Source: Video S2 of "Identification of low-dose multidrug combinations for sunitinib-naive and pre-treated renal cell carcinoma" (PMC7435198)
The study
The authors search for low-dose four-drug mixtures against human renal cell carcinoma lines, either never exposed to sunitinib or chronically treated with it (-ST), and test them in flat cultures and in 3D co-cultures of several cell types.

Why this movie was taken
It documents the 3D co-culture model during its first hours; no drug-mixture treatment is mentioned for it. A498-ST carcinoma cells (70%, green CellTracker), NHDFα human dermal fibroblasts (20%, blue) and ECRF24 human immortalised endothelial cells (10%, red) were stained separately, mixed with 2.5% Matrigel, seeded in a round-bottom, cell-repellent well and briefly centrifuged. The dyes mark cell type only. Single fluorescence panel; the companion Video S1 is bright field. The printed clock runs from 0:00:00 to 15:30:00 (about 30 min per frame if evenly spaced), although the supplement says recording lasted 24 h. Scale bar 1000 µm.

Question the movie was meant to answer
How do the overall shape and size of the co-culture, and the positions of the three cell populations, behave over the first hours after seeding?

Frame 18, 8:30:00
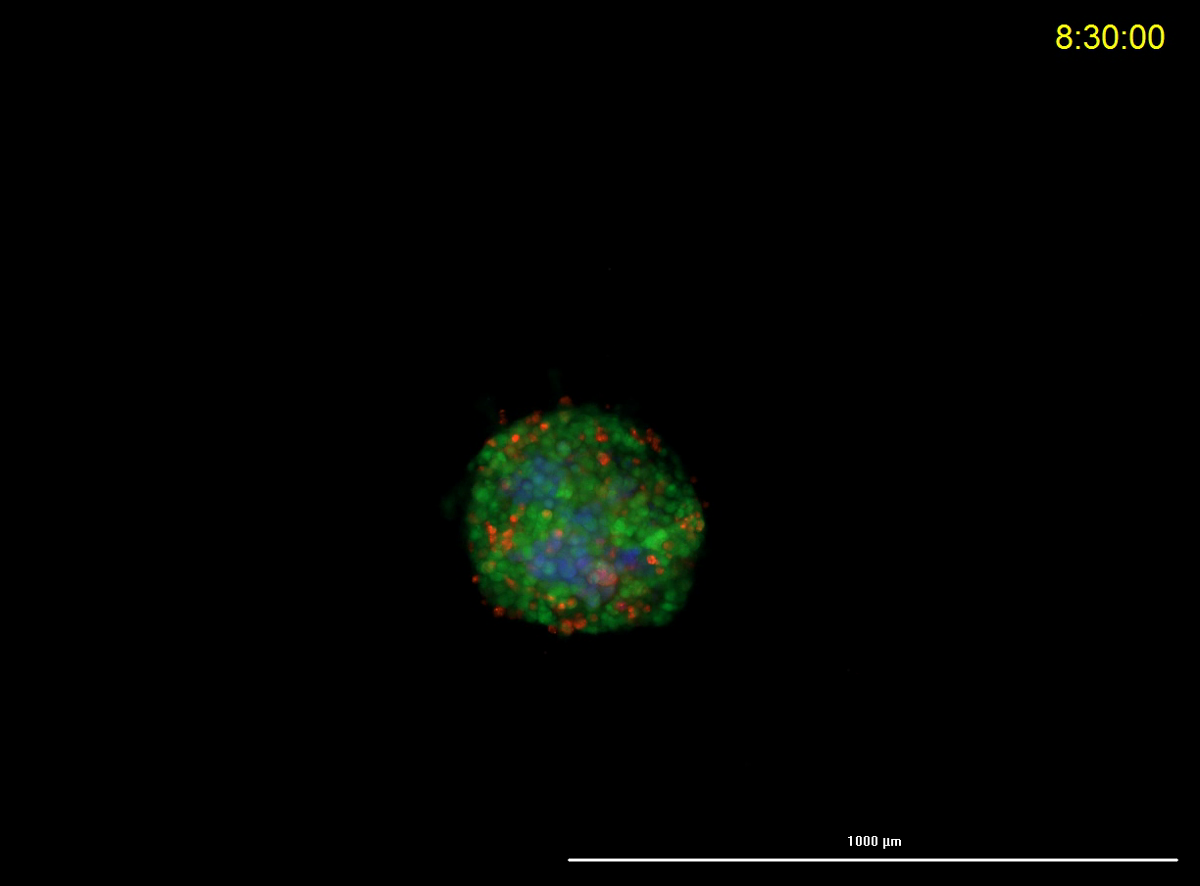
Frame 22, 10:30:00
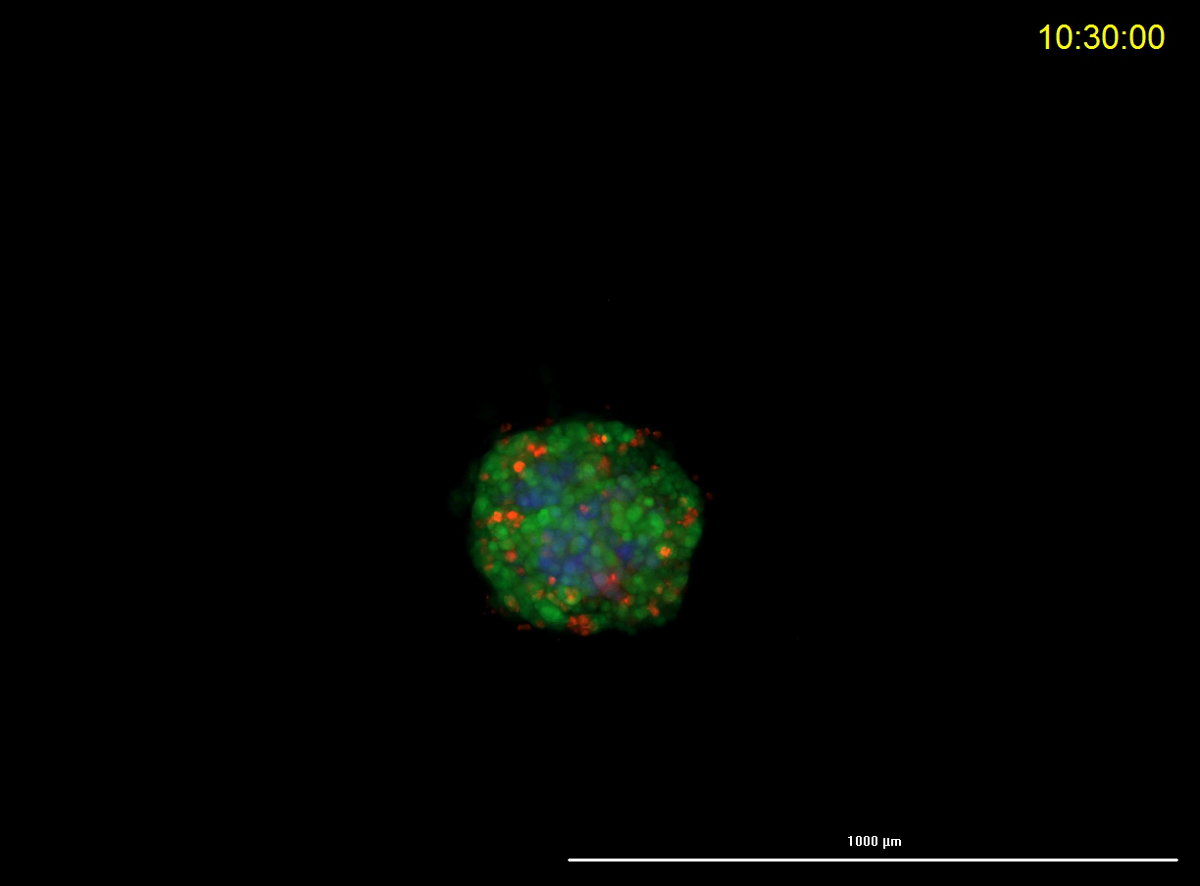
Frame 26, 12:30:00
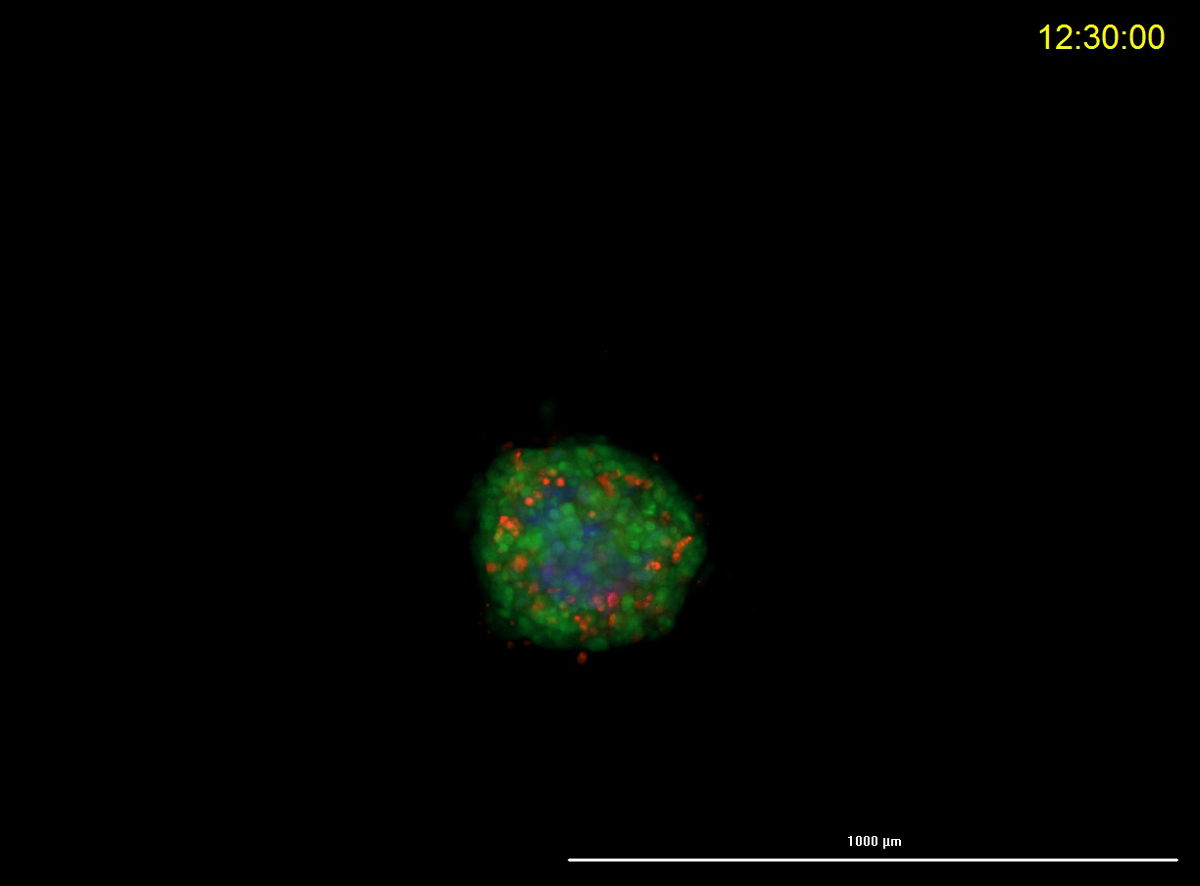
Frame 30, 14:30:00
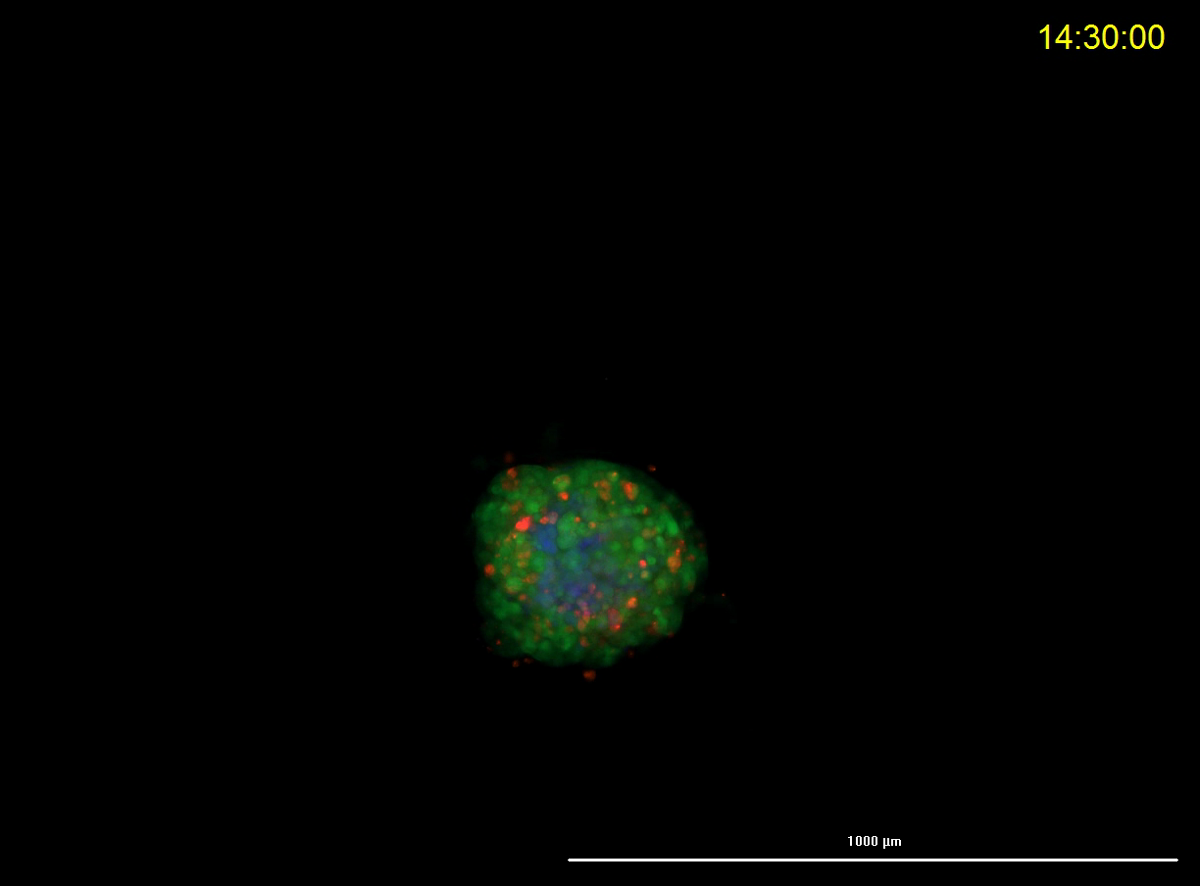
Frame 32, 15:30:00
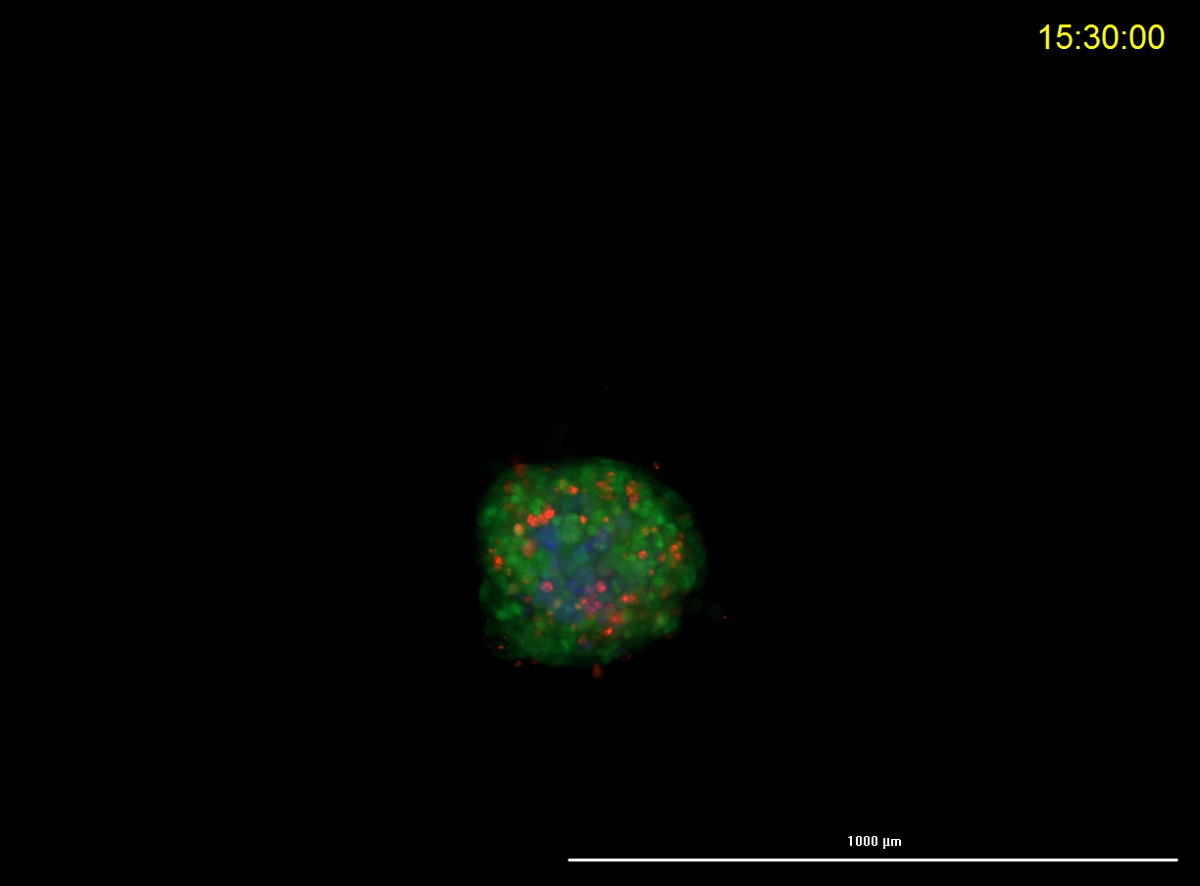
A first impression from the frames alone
Endothelial cells pass from a prominent peripheral stage to burial beneath a carcinoma cortex. Seen: from roughly 5:00 to 10:30 endothelial signals are prominent along the margin. After 10:30 the outermost band becomes almost purely carcinoma, and many endothelial signals lie just beneath it, partly ringing the fibroblast domain by 12:30-14:30. Inference: carcinoma cells may spread over the endothelial cells as the surface seals, or endothelial cells may move inward toward fibroblasts. The change comes late, when plan-view size alters little, so compaction alone is an unlikely cause. The result is a provisional three-zone arrangement: fibroblast core, endothelial band, carcinoma cortex. A focus shift in a thickening mass remains a serious alternative.

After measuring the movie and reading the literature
Blood-vessel-type cells vanish from a mini-tumour's edge
In one forming kidney-cancer mini-tumour, most of the blood-vessel-type cell signal left the visible edge, most steeply 10.5 to 11.5 hours after filming began, while signal rose further in, but most individual cells could not be followed, so whether they were buried is unproven.

A loose disc of carcinoma cells, fibroblasts and endothelial cells rounds up into a spheroid. Do endothelial cells, at first on the margin, become buried beneath a carcinoma cortex?

The rim does lose them. Red puncta signal in the outer 20 µm of the projected outline falls from 77-89 units (frames 11-15) to 56-60 (16-20), then from 46 to 17 between frames 22 and 24, and stays low. Green puncta, measured identically, go only from 0.28 to 0.23 in rim share while red goes from 0.29 to 0.04. By counts, 25% of 53 spots lie within 20 µm at frame 22 and 10% of 59 at frame 24, where even scatter gives about 22%. So the earlier stage is near even scatter, and the depletion is the event. It is not wholly uniform: across the late step 6 of 8 sectors fall, the top was already empty and the left rises slightly.

Signal reappears inward: 20-40 µm peaks at frame 24, 40-70 µm at frame 26, the deepest band at frame 32, with about 16% lost overall. Bright field of the same spheroid shows a sharp edge and a margin smoothed by frames 18-20, so a simple focus change is unlikely.

The cell-level test is weaker than this picture. Of 28 rim tracks, 8 reach 20 µm or deeper and 17 are lost at the rim; deepening is no commoner late (8 of 20) than early (11 of 27). Top tracks do not deepen (0 of 5), while side tracks do (7 of 10). With the visible core sliding about 40 µm against the outline, rolling probably explains part of the top and bottom change; it does not explain the right side well. Endothelial death is also open, since fragments appear at the margin.

I still favour passive carriage inward with the sealing tissue (about 40%): red motion is not distinguishable from green flow. Preference for fibroblasts is not supported. True burial, carcinoma spreading and adhesion are untested; a 2D view cannot separate burial from movement onto another face. 'Three zones' fits only as a transient projected pattern around 11:30-13:30.

The source paper shows formation in Fig. 3a and the videos, with no comment on radial position in the passages read. The same laboratory reported endothelial cells near central fibroblasts in colorectal spheroids, as did others in breast. What is left is timing in one renal spheroid; replicate confocal stacks would settle it.

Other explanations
1. Rolling or sliding changes the view, as main cause: about 25%, and a contributor more likely than not. For: drift of about 65 µm down the image in frames 17-32 while the visible core shifts about 40 µm up relative to the outline; this would carry top-rim cells out of view and bottom cells inward, matching the emptied top without inward tracks (0 of 5 and 0 of 6) and 5 of 12 bottom tracks from 25-50 µm deepening. Against: it should not empty the right rim (6.3 to 1.8 from frames 19-21 to 25-28) or deepen 7 of 10 side tracks.
2. Death, detachment or dye loss of rim endothelial cells: about 15%. For: 17 of 28 rim tracks end at the rim, red fragments at the lower-left margin from about frame 22, about 16% signal loss. Against: gain in the next bands. Track loss is also what crowding and 30-min sampling would give.
3. Focus shift or thickening mass: about 12%. For: green edge gradient falls from 2.2 to 1.4 and green texture declines. Against: bright-field edge stays sharp (6.2 to 6.7), red spot sharpness does not fall, green puncta keep most rim share. The laboratory's 2019 methods use focus-stacked projections; not stated in the passages read here. Movement onto the upper or lower face is not excluded by any of this.
4. Compaction alone: about 5%. Area falls about 12%, more than 'alters little' suggests, but uniform shrinkage would not cut red rim share while green barely changes.
Remaining few per cent: active inward migration.

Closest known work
Nearest: PMC6506470 (opened), same laboratory, colorectal cells with ECRF24 and fibroblasts, 30-min kinetic movies; endothelial cells tended to lie near fibroblasts in the centre. Same: endothelial cells end inside. Differs: tumour and fibroblast type, pictures at days 0, 2, 5, no timed rim loss in the text read; its movies were not opened, so they may show it.
PMC8219978 (opened): breast tumour, fibroblast and endothelial spheroids; both stromal types share the core; no early time course in the passages read.
PMC6315484 (opened): endothelial-stromal time-lapse without tumour; minority endothelial cells accumulate at the periphery, foci by 4 h.
PMC11940881 (opened): endothelial cluster in the core of 3-day pancreatic triple cultures.
PMC13684131 (opened): fibroblast position against surface tension; no endothelial cells in the passages read.
PMC8197009 (opened): same laboratory's renal model; no endothelial radial position in the passages read.
PMC6056662 (opened, no keyword match).
Left as new: only the timing of rim depletion in one renal spheroid.

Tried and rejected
- Single-cell confirmation: not obtained. 8 of 28 rim tracks reach 20 µm or deeper, 17 lost at the rim; deepening fraction 8/20 late against 11/27 early. Tracks are fragmented (104 of 510 last at least 6 frames) with some implausible jumps.
- Fibroblast attraction: not supported at any of 11 frames tested.
- Independent red motion relative to green flow: no significant difference in any of 6 epochs.
- Outline artefact: four thresholds and a bright-field outline agree in direction.
- In-plane spin, about 9 degrees: cannot change radial depth.
- Unsubtracted red share of the outer fifth also falls, about 0.11 to 0.04.
- Literature searches found no timed rim-to-interior report; only openly licensed abstracts are searchable.

